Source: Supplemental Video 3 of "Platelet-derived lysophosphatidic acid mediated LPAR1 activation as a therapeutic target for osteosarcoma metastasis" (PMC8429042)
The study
The authors ask how molecules released by activated platelets act on human osteosarcoma cells. One of these is lysophosphatidic acid (LPA), a lipid that signals through G protein-coupled receptors (LPARs). They use cultured cell lines, migration and invasion chambers, and mouse models of lung metastasis.

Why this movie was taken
It is one of four time-lapse movies of two osteosarcoma lines, MG-63 and HuO9, each filmed with LPA or with PBS as the control. This one is listed as HuO9 cells treated with 100 nM LPA; the matching PBS control is a separate movie. It is a single grey-scale transmitted-light field (it looks like phase contrast) with no fluorescent marker. The clock at lower right runs from 0:00 to 3:40, most likely hours:minutes, though the unit is not stated. Whether LPA was added just before the first frame is not stated. No scale bar is visible in the frames shown.

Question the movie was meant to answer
Do the shape, edges or movement of HuO9 cells change over time in the presence of LPA, and if so, how and when?

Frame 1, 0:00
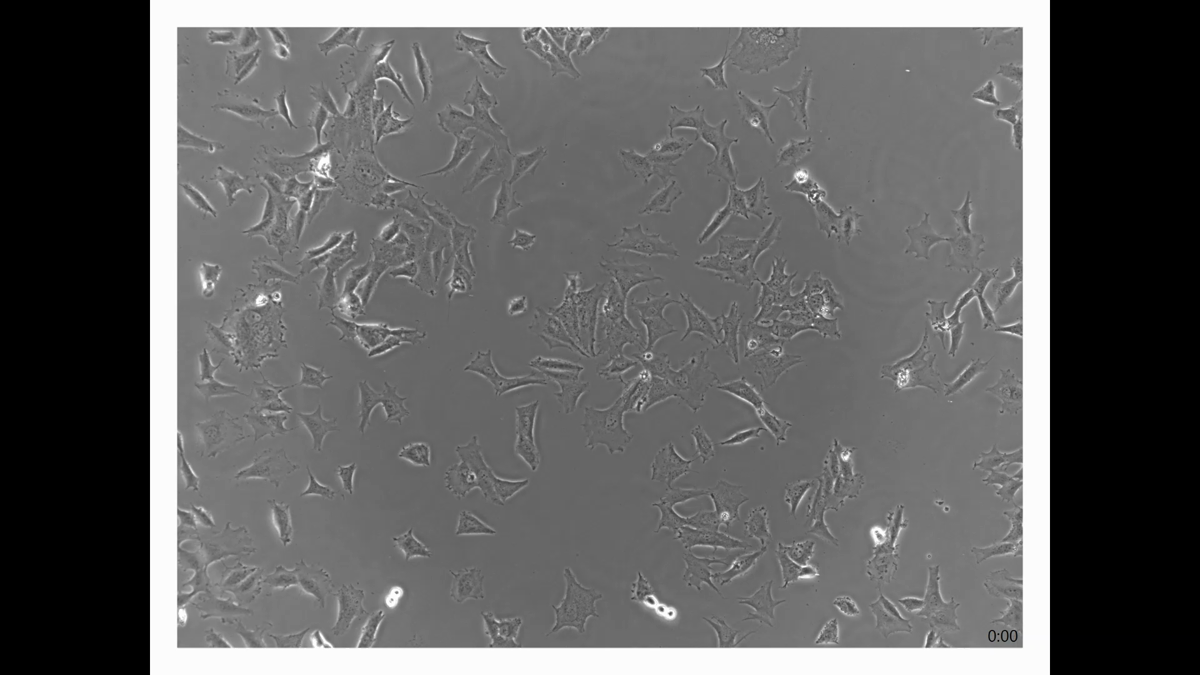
HuO9 cells are human osteosarcoma cells that crawl on the dish by balancing actin-driven protrusion at their edges, grip through integrin adhesions, and myosin contraction that pulls the body along. LPA can act on both sides of that balance. In other cells, its receptors couple through Gi to PI3K and Rac, which favour sheet-like lamellipodia, and through G12/13 to RhoA and ROCK, which favour contraction and can round cells up or retract their edges. The movie asks which response, if any, dominates here.

At 0:00 the cells are well attached but sparse, partly single and partly in loose islands with open substrate to move into. Most are spindle-shaped or star-shaped, with inward-curving edges strung between pointed corners, as expected when cortical tension pulls between a few discrete adhesions. Few show a broad, smooth leading edge, so most lack an obvious front. A few very large, flat cells have jagged, spiky margins; they may be polyploid, which is common in osteosarcoma lines. The scattered rounded, phase-bright cells are probably dividing, loosely attached or dying.

A single frame cannot show movement, and because the time of LPA addition is unknown, this may not be a truly unstimulated baseline.

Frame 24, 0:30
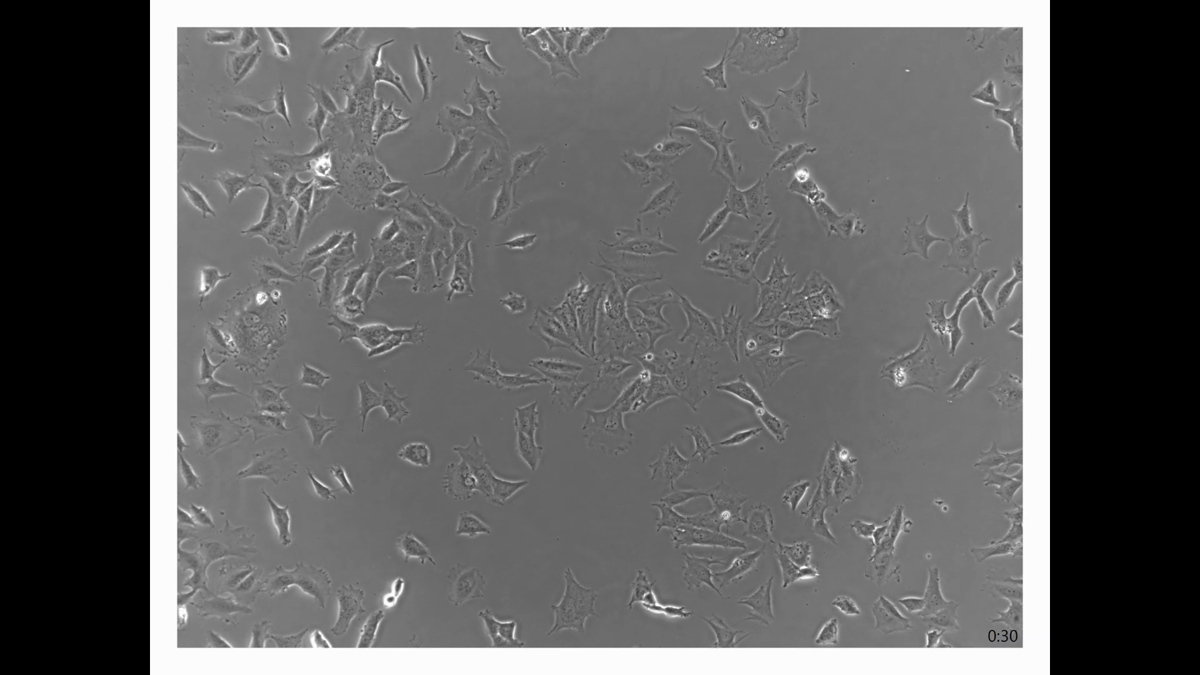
Over this half hour the HuO9 cells mostly remodel their edges in place: most stay near where they were, and there is no field-wide rounding or retraction. A strong, synchronous RhoA/ROCK contraction is therefore not evident, although one completed before filming cannot be excluded.

The clearest change is spreading by several rounded cells. The bright chain at the lower edge and the round cell beside the elongated cell at lower right flatten from about 0:10–0:20 and put out pointed processes; a close pair at lower left begins later. This requires new actin protrusion and integrin grip, and fits daughters respreading after division, though no division was seen. It also argues that these cells were not dying; other bright cells stay round.

A small isolated star-shaped cell draws out into a spindle, and a few spiky cells, including the large flat one at left, acquire smoother margins. That could be early Rac-driven lamellipodia, but attributing it to LPA needs the PBS movie.

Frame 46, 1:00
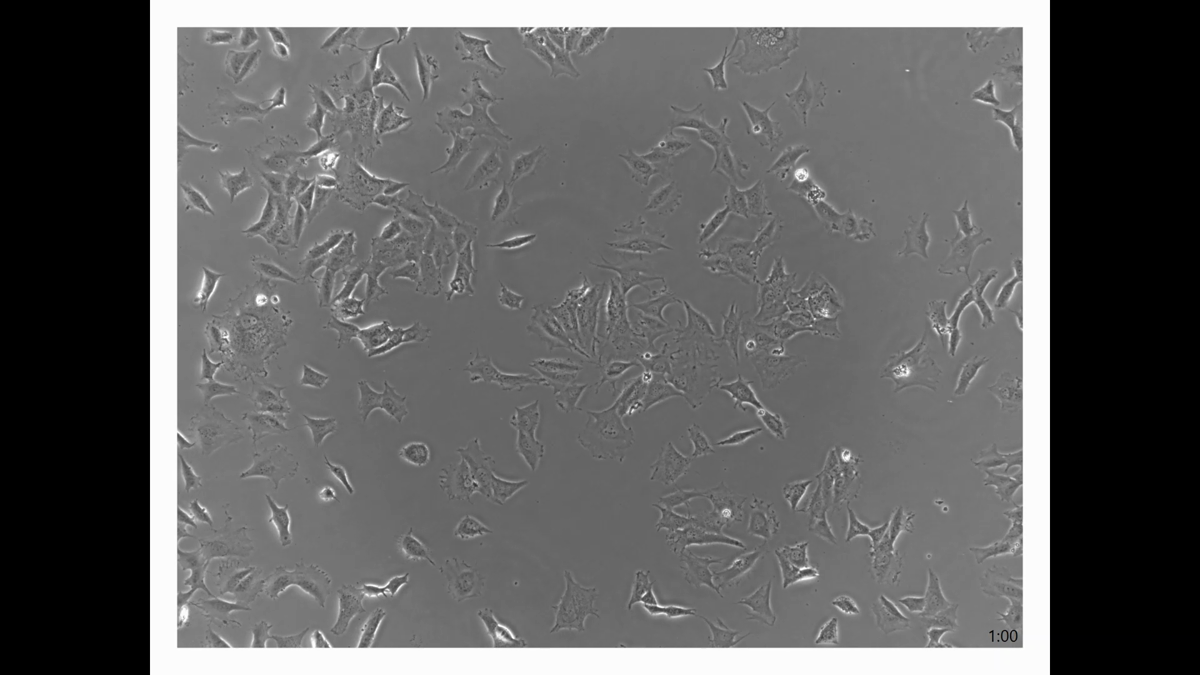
HuO9 cells keep remodelling individually, with protrusion and retraction side by side and little net travel. The bright pair at lower left flattens mostly by about 0:45 and pulls out pointed ends, and a compact cell at lower right broadens into a triangle against its neighbour. Both fit actin protrusion and adhesion building, as in respreading daughters.

One cell now looks mitotic. At the lower edge, a cell squeezed against its neighbour draws in its corners by about 0:40, and from about 0:50 a dark bar lies across its middle. This is probably a metaphase plate in a cell that stays stretched instead of becoming a sphere.

A different retraction occurs in one of two small neighbouring spindles at lower left: between 0:40 and 0:45 its long process lets go and it recoils into a small, spiky, rounded body, while its partner remains elongated. Adhesion release with cortical contraction is likely. Mitotic entry or early death is possible, and one cell does not indicate an LPA-wide RhoA response.

A nearby star-shaped cell loses its upper point and becomes a taut triangle, suggesting tension redistributed over fewer adhesions. The large flat cell at left still has a scalloped margin, which weakens my earlier suggestion of Rac-driven smoothing. No common front or direction has emerged.

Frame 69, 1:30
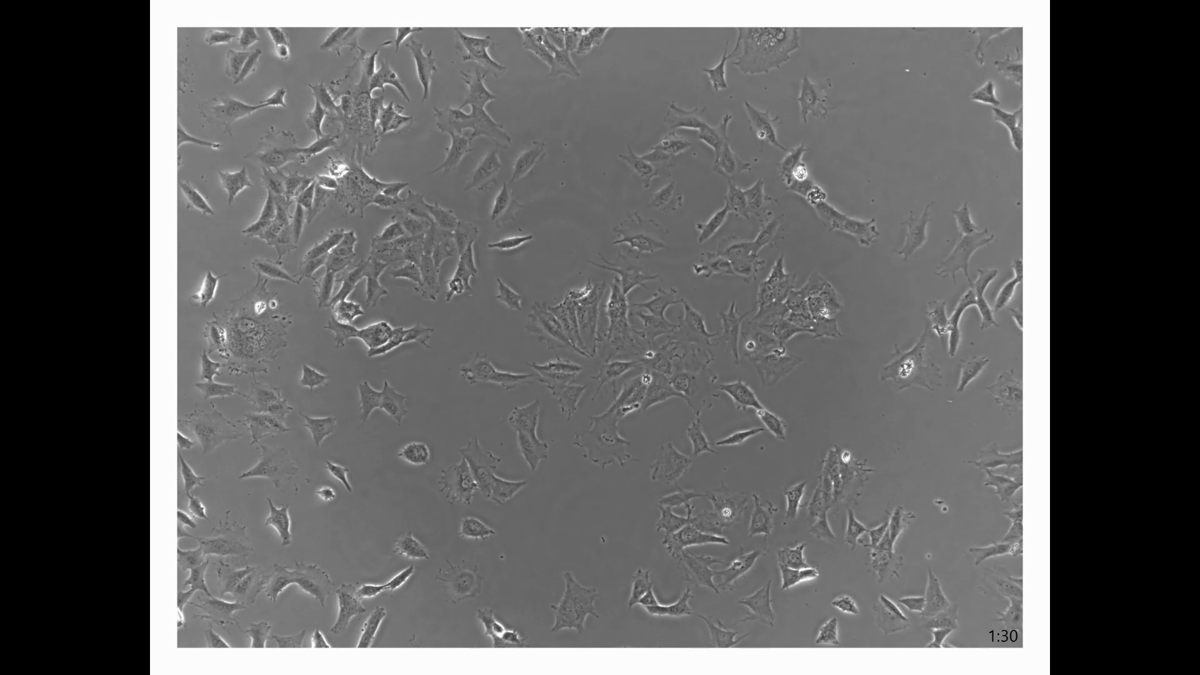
HuO9 cells are now changing shape more clearly, and several become elongated, still each along its own axis. The small compact cell left of the central island draws out into a spindle. At upper right, a broad star-shaped cell narrows and points toward the bright rounded cells, while the cell on their far side stretches away from them. This probably reflects protrusion concentrating at the ends while myosin tension pulls in the sides. It could be a Rac–Rho balance tuned by LPA, but ordinary polarisation would look similar.

At the lower edge, the cell with the probable metaphase plate splits into two rounded bodies between about 1:05 and 1:15, in line with the bar's position. Chromosome separation followed by cytokinesis is therefore the best reading, about 30–35 minutes after the cell drew in. By 1:30 one daughter is already dimmer and flatter.

Other cells shorten: at lower left, the spindle whose partner recoiled earlier pulls in its upper process and broadens, probably by releasing adhesion at that end. The previously bright pair at lower left is now slender, consistent with continued respreading.

The islands stay largely in place, so shape change still exceeds migration.

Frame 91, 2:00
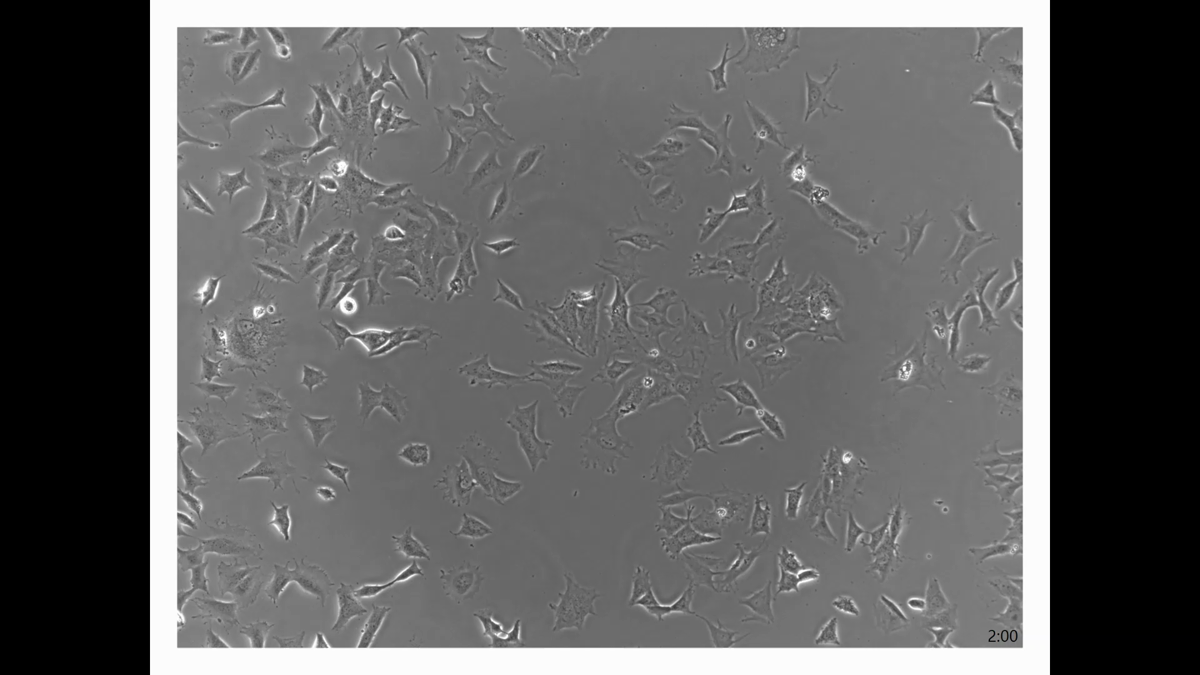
HuO9 cells now show scattered, staggered rounding while their neighbours remain attached. Just below the large left-hand island, an already compact cell pulls in its remaining attachments from about 1:40 and is a smooth, phase-bright sphere by about 1:50, then stays round. A second cell, inside that island, rounds more slowly and is clearly bright by 2:00; another, at lower right, shortens abruptly at 1:55 into a bright oval. Adhesion release with RhoA/ROCK-driven cortical contraction could produce this, and mitotic entry is a strong candidate, but none of these cells divides yet. The different timings argue against one synchronous LPA-triggered contraction.

The short spindle right of that island shortens into a compact, pointed cell, so elongation is not a lasting, field-wide trend. Yet the upper-right cell lengthens further, and one of the two daughters at the lower edge puts out pointed ends while still joined to its sister, as expected of respreading.

Several other cells gain concave, spiky edges. The large flat cell at left exchanges its broad, ruffled rim for radial spikes from about 1:40, probably as membrane retracts between persisting adhesions and leaves retraction fibres. Net migration remains small.

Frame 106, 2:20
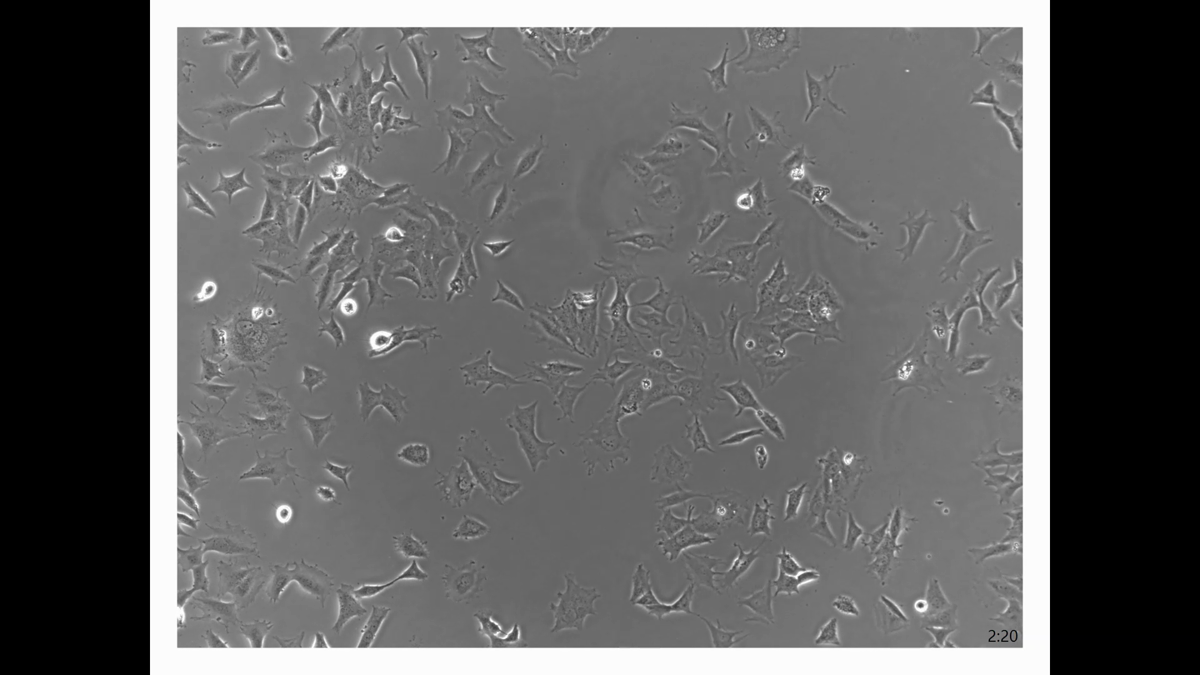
HuO9 rounding becomes more frequent, but still one cell at a time. In the island at upper centre-right, one cell is mostly rounded by 2:05. At lower left, a pointed cell draws in its corners from about 2:05 and is round by 2:15. The bright oval at lower right becomes a sphere by 2:15–2:20. Just below the large left-hand island, a cell stretched between neighbours thins its link to the left partner, then pulls free and rounds by 2:15; the partner shortens as the link thins, suggesting the link bore tension. At the far left, an angular cell becomes a smooth oval by 2:20; the small body at its side has been attached since the start, so it is not a new bleb.

Adhesion disassembly plus RhoA/ROCK-driven cortical tension probably underlies this. In HeLa cells, both mitotic cells and interphase cells losing adhesion round by actomyosin contraction [PMC10165398], so shape alone does not settle the cause. Mitotic entry remains a strong candidate, although about five roundings in 20 minutes among a couple of hundred cells is perhaps twice what an unsynchronised daily cycle would give, on small numbers. None divides yet, including the cell round since 1:50. Most neighbours stay spread with little net travel, so a uniform LPA-driven contraction still looks unlikely.

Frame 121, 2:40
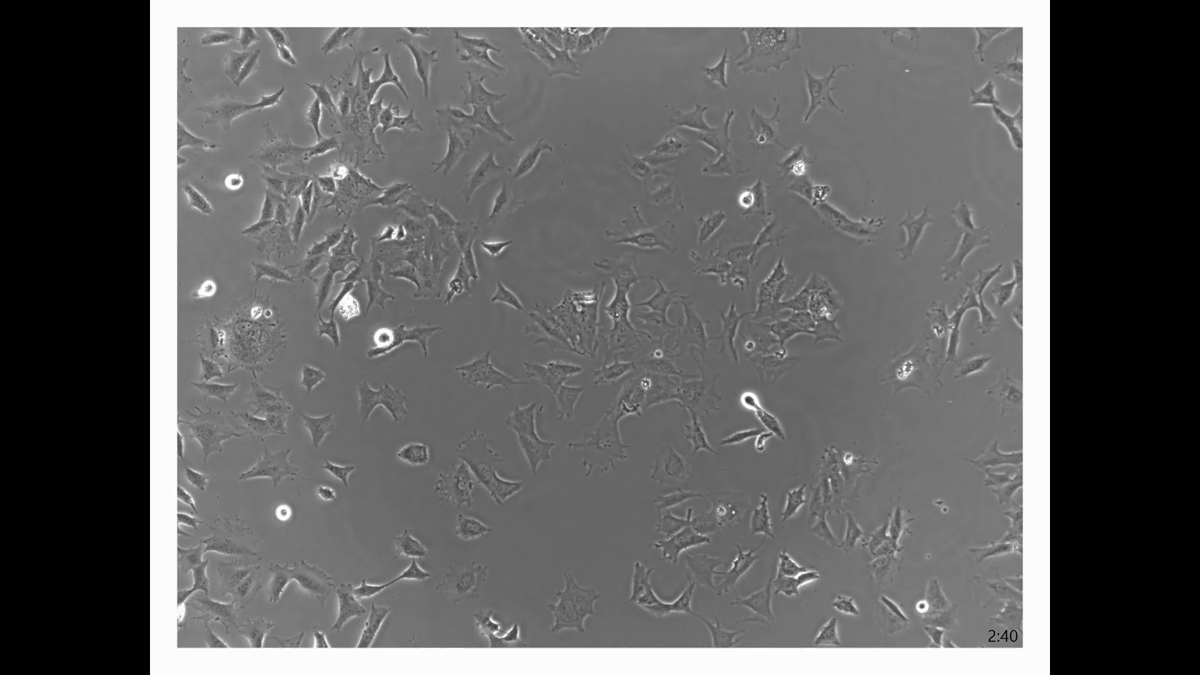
HuO9 rounding now has different outcomes in different cells. The cell inside the large left-hand island that was bright by 2:00 resolves into two adjacent bright bodies by 2:30, which stay paired. This fits cytokinesis and supports mitotic entry as one cause of rounding. The sphere just below that island, round since 1:50, instead becomes an enlarged, knobbly mass from about 2:30. Such blebbing occurs when cortical contraction pushes membrane outward, and apoptosis is probable, so my mitotic reading looks weaker for this cell.

New cells also round. At upper left, a star-shaped cell is still pointed at 2:30, draws in its corners by 2:35 and is a sphere by 2:40. In the linked pair at centre-right, one member narrows by 2:35, then balls up by 2:40, keeping a thin tail to its still-elongated partner, probably a retraction fibre or residual junction. The small crescent-shaped body beside them does not crawl: it appeared in open space at about 2:10, swings about freely and now lodges against a spindle tip, so it is probably a detached cell or dead fragment.

Most cells remain spread, so any LPA effect is not a uniform contraction.

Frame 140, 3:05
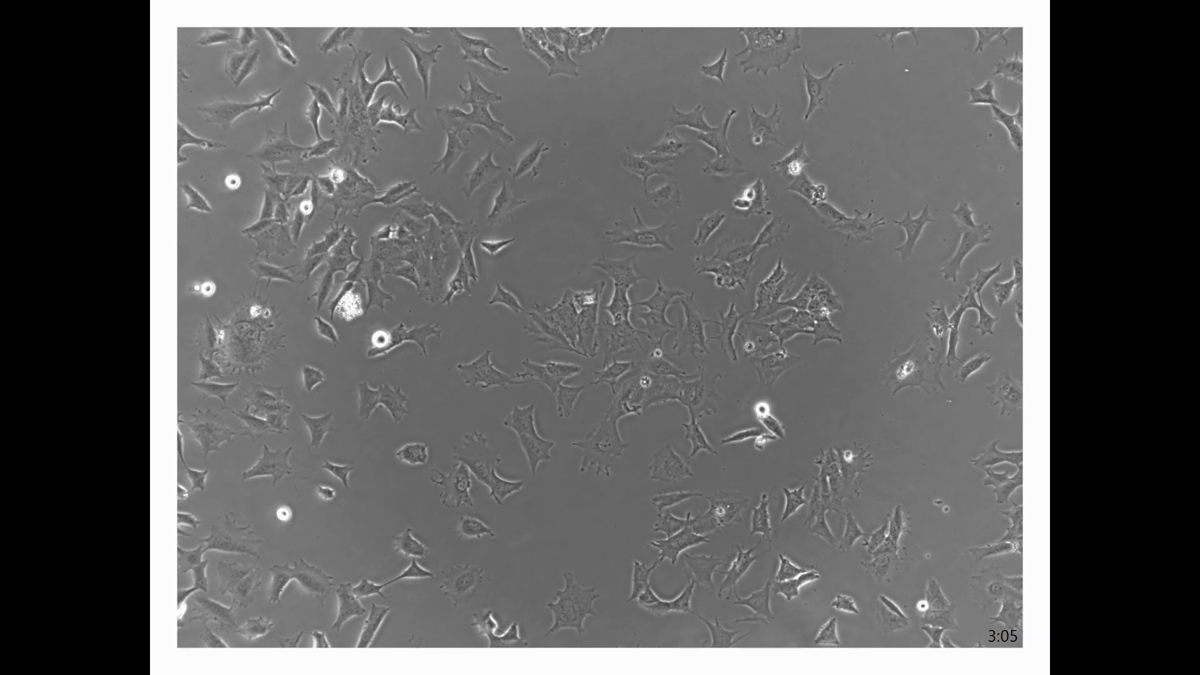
HuO9 cells now give the clearest sign that much of the rounding is mitotic. The cell in the upper centre-right island, round since at least 2:05, elongates and pinches into two touching bodies by about 2:50–2:55. By 3:05 the lower one is flattening and drawing out a point. About 45 minutes from rounding to splitting fits mitosis and cytokinesis, followed by integrin-based respreading. The pair inside the large left-hand island also dims and flattens, as expected of daughters regaining adhesion.

Another cell in that island's upper part shortens to a bright oval by 2:50 and a small sphere by 3:05. The newly rounded cells at upper left and centre-right remain undivided, the latter pulled closer to its spindle partner as their link shortens. The knobbly mass stays swollen and does not respread, so apoptosis remains probable there.

Most neighbours only trim or reshape their processes, with little net travel. These divisions say little about LPA without the PBS movie.

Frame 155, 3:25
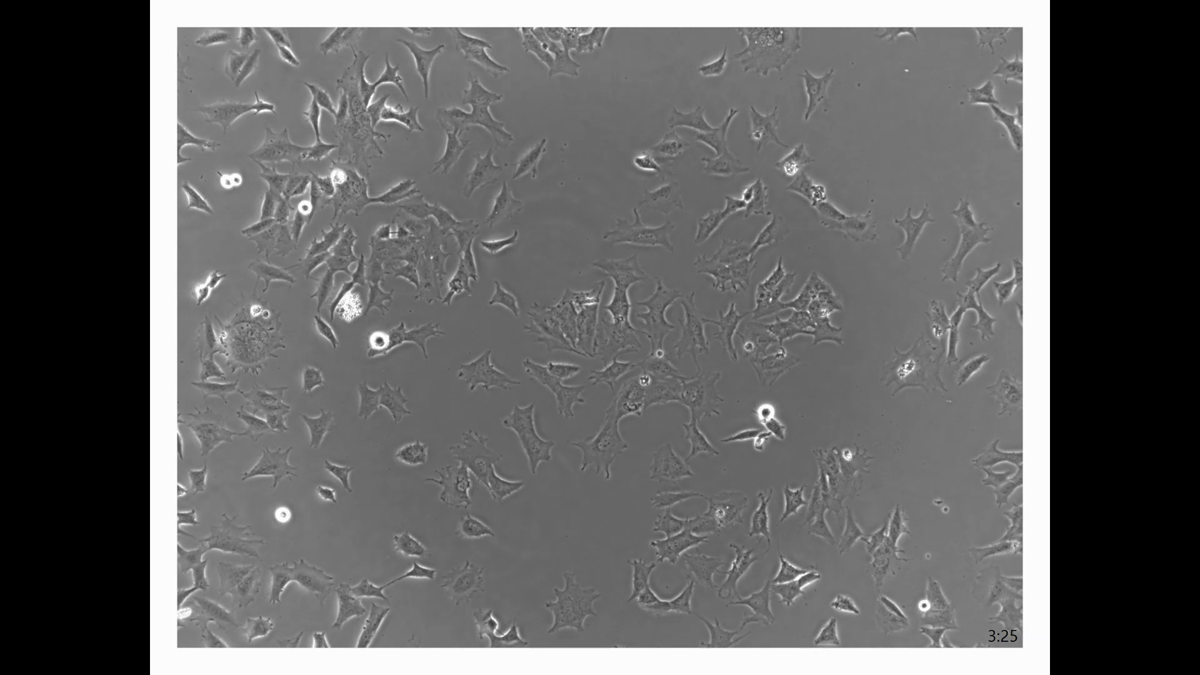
Two more of the rounded HuO9 cells divide, which strengthens mitosis as a main cause of the staggered rounding. The far-left cell, round by 2:20, splits into two touching bodies by about 3:10, and by 3:25 the pair has drawn out pointed ends. The small body that had clung to its side since the start had pulled away to a thin contact before the split, so it is debris or a fragment and not one of the daughters. The upper-left sphere, round by 2:40, lengthens and pinches by 3:20, then forms a bright doublet by 3:25. Both take roughly 40–50 minutes from rounding to splitting, like the earlier division, consistent with spindle assembly followed by actomyosin-ring cytokinesis. In the upper centre-right island, the lower daughter extends into a spindle, probably by rebuilding actin protrusions and integrin adhesions.

Rounding continues: a cell above that island becomes a bright oval by 3:25. Three spheres round since about 2:15–2:20, at lower left, lower right and below the large left-hand island, remain undivided, so slow or arrested mitosis, or detachment, remains possible. Most neighbours only trim their processes, with no shared front or clear migration attributable to LPA.

